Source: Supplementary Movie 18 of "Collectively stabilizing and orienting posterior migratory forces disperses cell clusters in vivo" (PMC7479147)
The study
The authors use two-photon live imaging of Drosophila embryos to follow primordial germ cells (PGCs), which start as a tight cluster of about 30-40 cells enclosed by the endoderm, and test the roles of cell-cell adhesion, contractility and guidance in their behaviour.

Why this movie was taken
It compares a control PGC cluster with one made to overexpress E-cadherin, the main adhesion molecule linking PGCs, tagged with the green fluorescent protein mClover2. Left panel (grey): control. Middle panel (grey, labelled Ecad OE): overexpressing cluster. Right panel (green, unlabelled): apparently the E-cadherin-mClover2 signal of the same overexpressing cluster. The grey marker is probably lifeact-tdTomato (F-actin, expressed in PGCs), but this is not stated for this movie. The printed clock runs from 0 to 40 min, counted from the endoderm's epithelial-to-mesenchymal transition; 21 frames, so about 2 min apart. No scale bar is shown.

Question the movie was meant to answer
How do the PGCs in each cluster behave over this period, and does extra E-cadherin make any difference?

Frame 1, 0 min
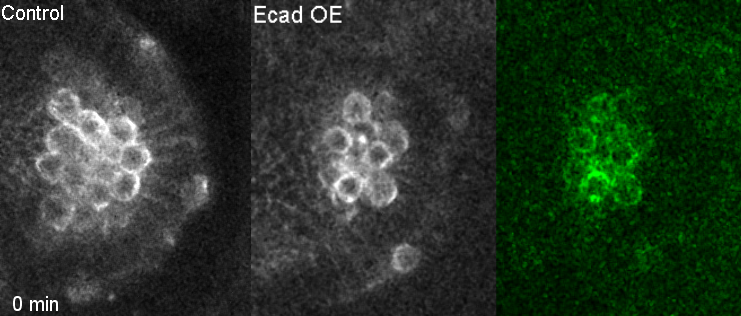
Primordial germ cells (PGCs) have been carried into the embryo inside the pocket of the posterior midgut primordium, where they sit as a cluster held together by E-cadherin. In other work, the surrounding endoderm loosens its junctions at its epithelial-to-mesenchymal transition, and the PGCs, polarised by the G-protein-coupled receptor Tre1, lose adhesion to one another, separate and crawl out between the endodermal cells. Separating means that forces from each cell's actomyosin cortex must overcome the cadherin bonds between neighbours. Extra E-cadherin asks whether the strength of those bonds limits dispersal, or whether the cells can pull apart regardless.

At time zero both clusters are still cohesive. The PGCs are rounded and closely packed, each outlined by a cortex probably marked by lifeact. Several outer control cells have a stronger cortex on their free, outward-facing side; this could be early polarity, but one frame cannot show that. No obvious protrusions penetrate the endoderm. In the overexpressing embryo, E-cadherin-mClover2 follows many PGC outlines but is uneven, strongest around one cell at the cluster's edge, so its level probably varies between cells or contacts. One PGC-like cell already lies apart; it may have been left outside the cluster earlier rather than having just escaped.

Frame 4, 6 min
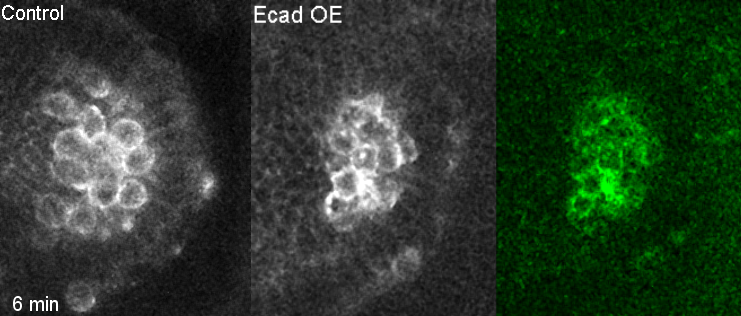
The overexpressing PGCs pack more closely against one another, although the cluster as a whole does not shrink and neither cluster has dispersed. Between 2 and 4 min their round outlines become angular, spaces between them fill and neighbours flatten together, yet the outline of the group at 4-6 min is slightly larger than at 0 min and somewhat longer. Extra cadherin could enlarge contacts by binding neighbours and anchoring cortical actin through catenins. However, the actin marker and E-cadherin-mClover2 brighten together, most where several cells meet in the lower part of the cluster, so deeper, overlapping cells coming into the focal plane could give the same picture.

Control PGCs stay mostly round and meet over limited contacts. A few at the margin sit more loosely and one elongates, which may be early loosening, but no cell has clearly left.

The lone cell in the overexpressing embryo barely moves, and a similar outlying cell becomes clear in the control, so both probably lay outside already rather than dispersing now.

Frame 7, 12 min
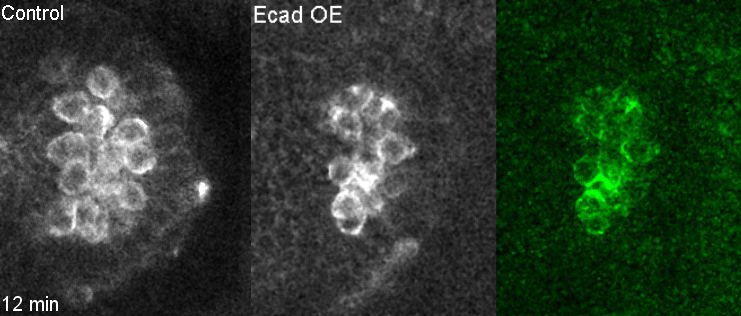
Both clusters now lengthen while their cells stay joined, which suggests that the PGCs are rearranging before they let go of one another. The control grows about a tenth longer between 6 and 12 min without narrowing much. Cells along its upper and outer margins become more distinct, with small gaps between them, and some keep a stronger cortex on their free side, which fits early polarity. None has clearly crossed the endoderm.

The overexpressing cluster lengthens by a similar amount but also narrows, reaching about twice as long as wide. By 10-12 min a notch on its inner side, away from the embryo's outer edge, marks off an upper group from a lower one, yet the two stay linked along the outer side through a PGC with a pointed, outward-facing tip. Cells at the lower end bulge out, while the lower group still shares a hub rich in actin and E-cadherin-mClover2. These PGCs therefore seem to change neighbours or shape without losing adhesion, although endoderm pressing in or contacts out of focus could also make the notch.

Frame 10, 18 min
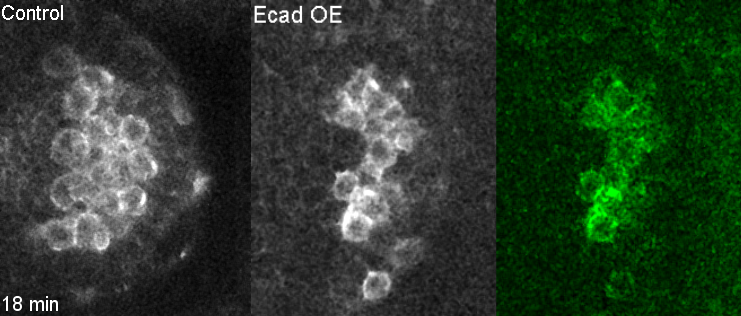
The overexpressing PGCs stretch further into a bent column without breaking apart. The notch deepens from the inner side, and by 18 min the upper and lower groups are joined by a narrow neck one or two cells wide. Cells in the upper group become angular, with pointed outer edges at 14-16 min, so they probably pull or move outward while contacts between neighbours hold. This shape need not come from extra adhesion: a wild-type cluster in another movie of the same study also bends into two lobes joined by a neck before it disperses. It may instead follow the shape of the midgut pocket, or cells heading outward in different directions.

E-cadherin-mClover2 remains strongest in the lower group, though its dense actin-rich hub opens into separate outlines, suggesting rearrangement or a shift in focus. Below the cluster, a round cell with a strong cortex but only faint E-cadherin-mClover2 sharpens by 18 min. No cell is seen leaving the cluster to reach that spot, so it is probably an outlier moving into focus.

Control PGCs stay rounded and keep elongating as a broad group. Outlines inside it are clearer, but some gaps have closed, so dispersal is not yet evident in either cluster.

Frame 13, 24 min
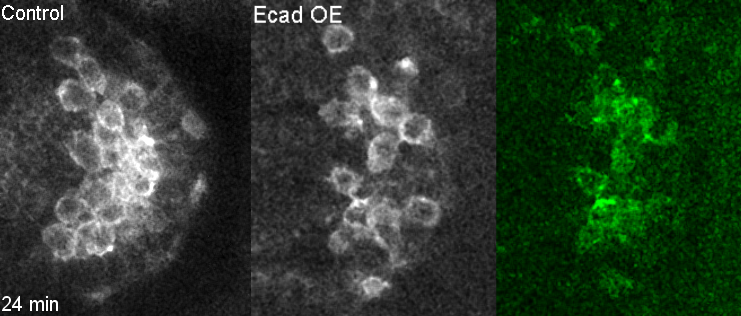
Dispersal starts to show in both clusters, so extra E-cadherin is not stopping it. In the overexpressing cluster, the narrow neck thins at 20-22 min and a gap opens above the lower group, while upper cells round up and meet over small contacts. Adhesion is thus being lost or reduced in this plane, although links above or below it could remain. The lower hub keeps the strongest E-cadherin-mClover2, drawn into a taut-looking line at 20 min, so cell-generated force probably pulls on adhesions that yield unevenly. A rounded PGC with weak E-cadherin-mClover2 becomes distinct beside the lower group, perhaps emerging from it. By 24 min a small spot rich in actin and E-cadherin lies just outside the upper group, which may be part of another cell on the move. The cell above the cluster fades in over 20-22 min already separate, so it comes into focus there and is not seen detaching.

Control PGCs string out at the upper end and several elongate, but the rest stay packed in a crescent. Actin intensifies along its convex, endoderm-facing side, perhaps from cortical contraction or cells crowding there; no complete crossing is resolved.

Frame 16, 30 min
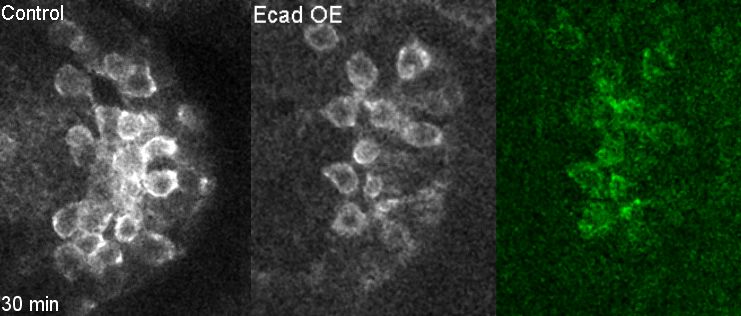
The overexpressing PGCs now arrange themselves like petals around shared hubs, with bodies outward and tapered ends inward. At 26-28 min cells of both the upper and the lower group point their narrow ends at a spot where E-cadherin-mClover2 is brightest, while their free faces bulge away. In other work, PGCs in the cluster align radially under Tre1, with fronts outward and the Rho activator RhoGEF2 at the rears in the centre (PMC9473612). Here too adhesion probably persists longest at the rears. The bright spot beside the upper group proves to be the tip of an elongated cell, whose body stands clear by 28-30 min with its cortex strongest on the outward side. E-cadherin-mClover2 has dimmed to roughly half its 14 min peak, but actin has dimmed too as cells spread, so this does not show E-cadherin removal.

In the control, actin on the convex side resolves into strong caps on the outward faces of separate cells, so polarised cortices explain it better than crowding alone. Two capped cells bulge outward by 28-30 min and a gap opens between them, while their rears stay attached to the packed core. At the upper end a space opens at 26 min and widens, parting several cells from the core, with only a thin strand beside it at 30 min.

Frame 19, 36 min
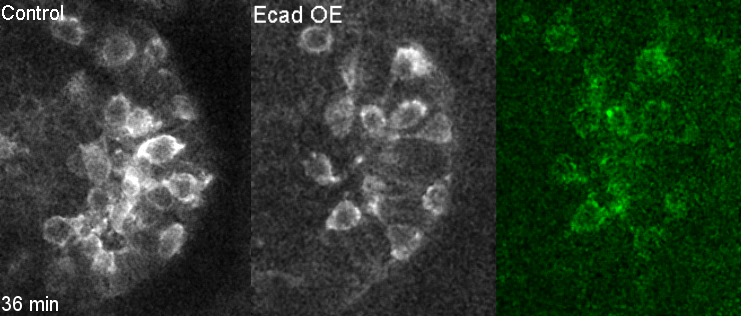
PGCs in both clusters now separate one by one, and where a link can be seen the rear is the last part to let go. In the control, three or more upper cells, still strung together at 32 min, stand apart by 36 min; one tapers to a thin pointed tail at 34 min. Of the two capped cells, one moves out by most of a cell diameter between 30 and 36 min, drawing out a narrow neck that is only a thin link by 36 min. Its neighbour becomes spindle-shaped with a pointed outward tip. The remaining core loosens but stays connected.

The overexpressing PGCs are more dispersed, several now near the embryo's outer edge, one with a strong outward actin cap. A faint thread marked by E-cadherin-mClover2 runs from that cell back to the upper hub at 32-34 min. On the inner side, another cell's actin-rich tail reaches a small central body at 32 min and thins to a strand at 34 min. By 36 min a gap separates the tail from a bright fragment, so this link has probably snapped. Wild-type PGCs in the same study also draw out actin-rich tails and then shed or keep them.

Migrating PGCs elsewhere are driven by rearward cortical actin flow rather than protrusions (PMC9473612), so a contractile rear probably strains these last adhesions. Whether cells have crossed the endoderm is unresolved.

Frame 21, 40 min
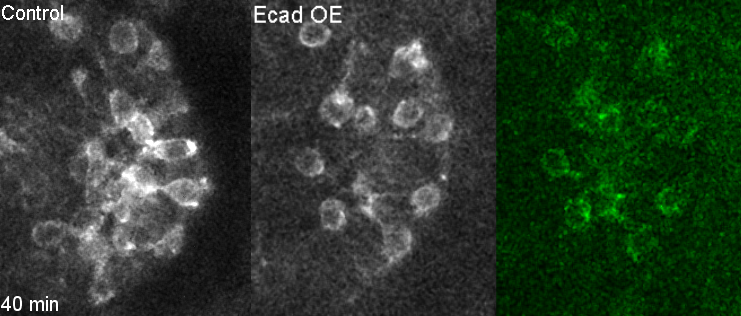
The movie ends with the overexpressing PGCs largely single, while the control keeps a connected core with cells already free around it. In the overexpressing embryo, the inner-side cell's actin tail shrinks to a stub at 38 min and the cell is nearly round by 40 min, although a little E-cadherin-mClover2 still marks the stub. Its neighbour below becomes round by 38 min. Cortical tension probably draws a cell back to a sphere once its last adhesion fails. E-cadherin-mClover2 still outlines several isolated cells. The small central remnant, rich in actin and E-cadherin, could be cells left behind or tails shed by those that departed.

In the control, the upper cells remain separate and rounded, but the two capped cells advance little. One draws its rear into a long, fine tether at 38 min and is still joined by a narrow waist at 40 min, with actin bright on the core side. The other elongates, with actin concentrated at its front and narrow rear. Neither is seen to break free.

Extra E-cadherin therefore does not prevent dispersal here. This cluster looks more scattered, but another control cluster in the study has also broken into single cells by about this time, so faster dispersal is not shown. Endoderm crossing also remains unresolved. Cell-generated force, or local weakening of adhesion, probably suffices to break the bonds.

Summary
PGCs start as a cohesive group in the midgut pocket, joined by cadherin bonds that each cell's actomyosin cortex must overcome to separate. At 0 min both clusters are packed and rounded. By 4-6 min the overexpressing cells look more angular and tightly packed, but the group does not shrink. Both clusters then lengthen (6-18 min), the overexpressing one into a bent column with a narrow neck. At 22-24 min that neck gaps in this plane, and at 26-28 min its PGCs radiate around hubs where E-cadherin-mClover2 is brightest at their tapered inner ends. The control's upper cells string out at 24 min and stand apart by 36 min, while endoderm-facing cells carry strong outward actin caps at 28-30 min and then draw out narrow rears still linked to the core at 40 min. By then the overexpressing PGCs are mostly single around a small actin- and E-cadherin-rich remnant. Outward polarisation and rear contraction probably drive separation, but myosin, Tre1 and forces were not seen.

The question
The movie answers partly. Both clusters disperse, and extra E-cadherin does not prevent it: overexpressing PGCs are separating by 24 min and widely spread by 36-40 min, some still outlined by E-cadherin-mClover2. Extra E-cadherin does not clearly change the route either. A wild-type cluster in another movie of the study also bends into two lobes with a neck, and tails that detach or are retained occur in wild type too. The overexpressing cluster ends more scattered than this control, whose core is still connected at 40 min, but another control in the study is also in single cells by then. Faster dispersal is therefore not established, with one embryo per condition, limited depth, and no measure of total E-cadherin relative to control. Complete passage through the endoderm is not resolved.

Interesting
First, rears let go last. A control leader draws out a fine tether (38 min), and an overexpressing cell's tail thins to a strand at 34 min, parts from a bright fragment at 36 min and retracts by 40 min. Residual adhesion and a contractile rear may both act there, or endoderm may squeeze the waist. I am fairly sure of the shapes, not the cause. Laser-cutting tethers, with myosin and endoderm membranes labelled, would distinguish these.

Second, E-cadherin-mClover2 is not spread evenly but concentrates where inner ends meet, at 26-28 min most clearly, and stays in a small central remnant at 40 min. Rearward cortical flow might carry cadherin to the hub, or overlapping membranes might brighten it. The remnant might also contain shed tails. I am moderately sure of the pattern; focus and dimming of both signals complicate it. Volumetric imaging beside a uniform membrane marker would test it.

Third, the cluster with extra E-cadherin looks at least as dispersed as the control. Added cadherin could also grip the endoderm and give traction. In other work, germ-cell-targeted E-cadherin-mClover2 left more PGCs outside the midgut than in controls, interpreted as better adhesion to the epithelium (PMC13273321). Embryo variation or staging could explain this single pair, so my confidence here is low. Many staged embryos, adhesion-dead E-cadherin and endoderm-specific cadherin loss would test it.

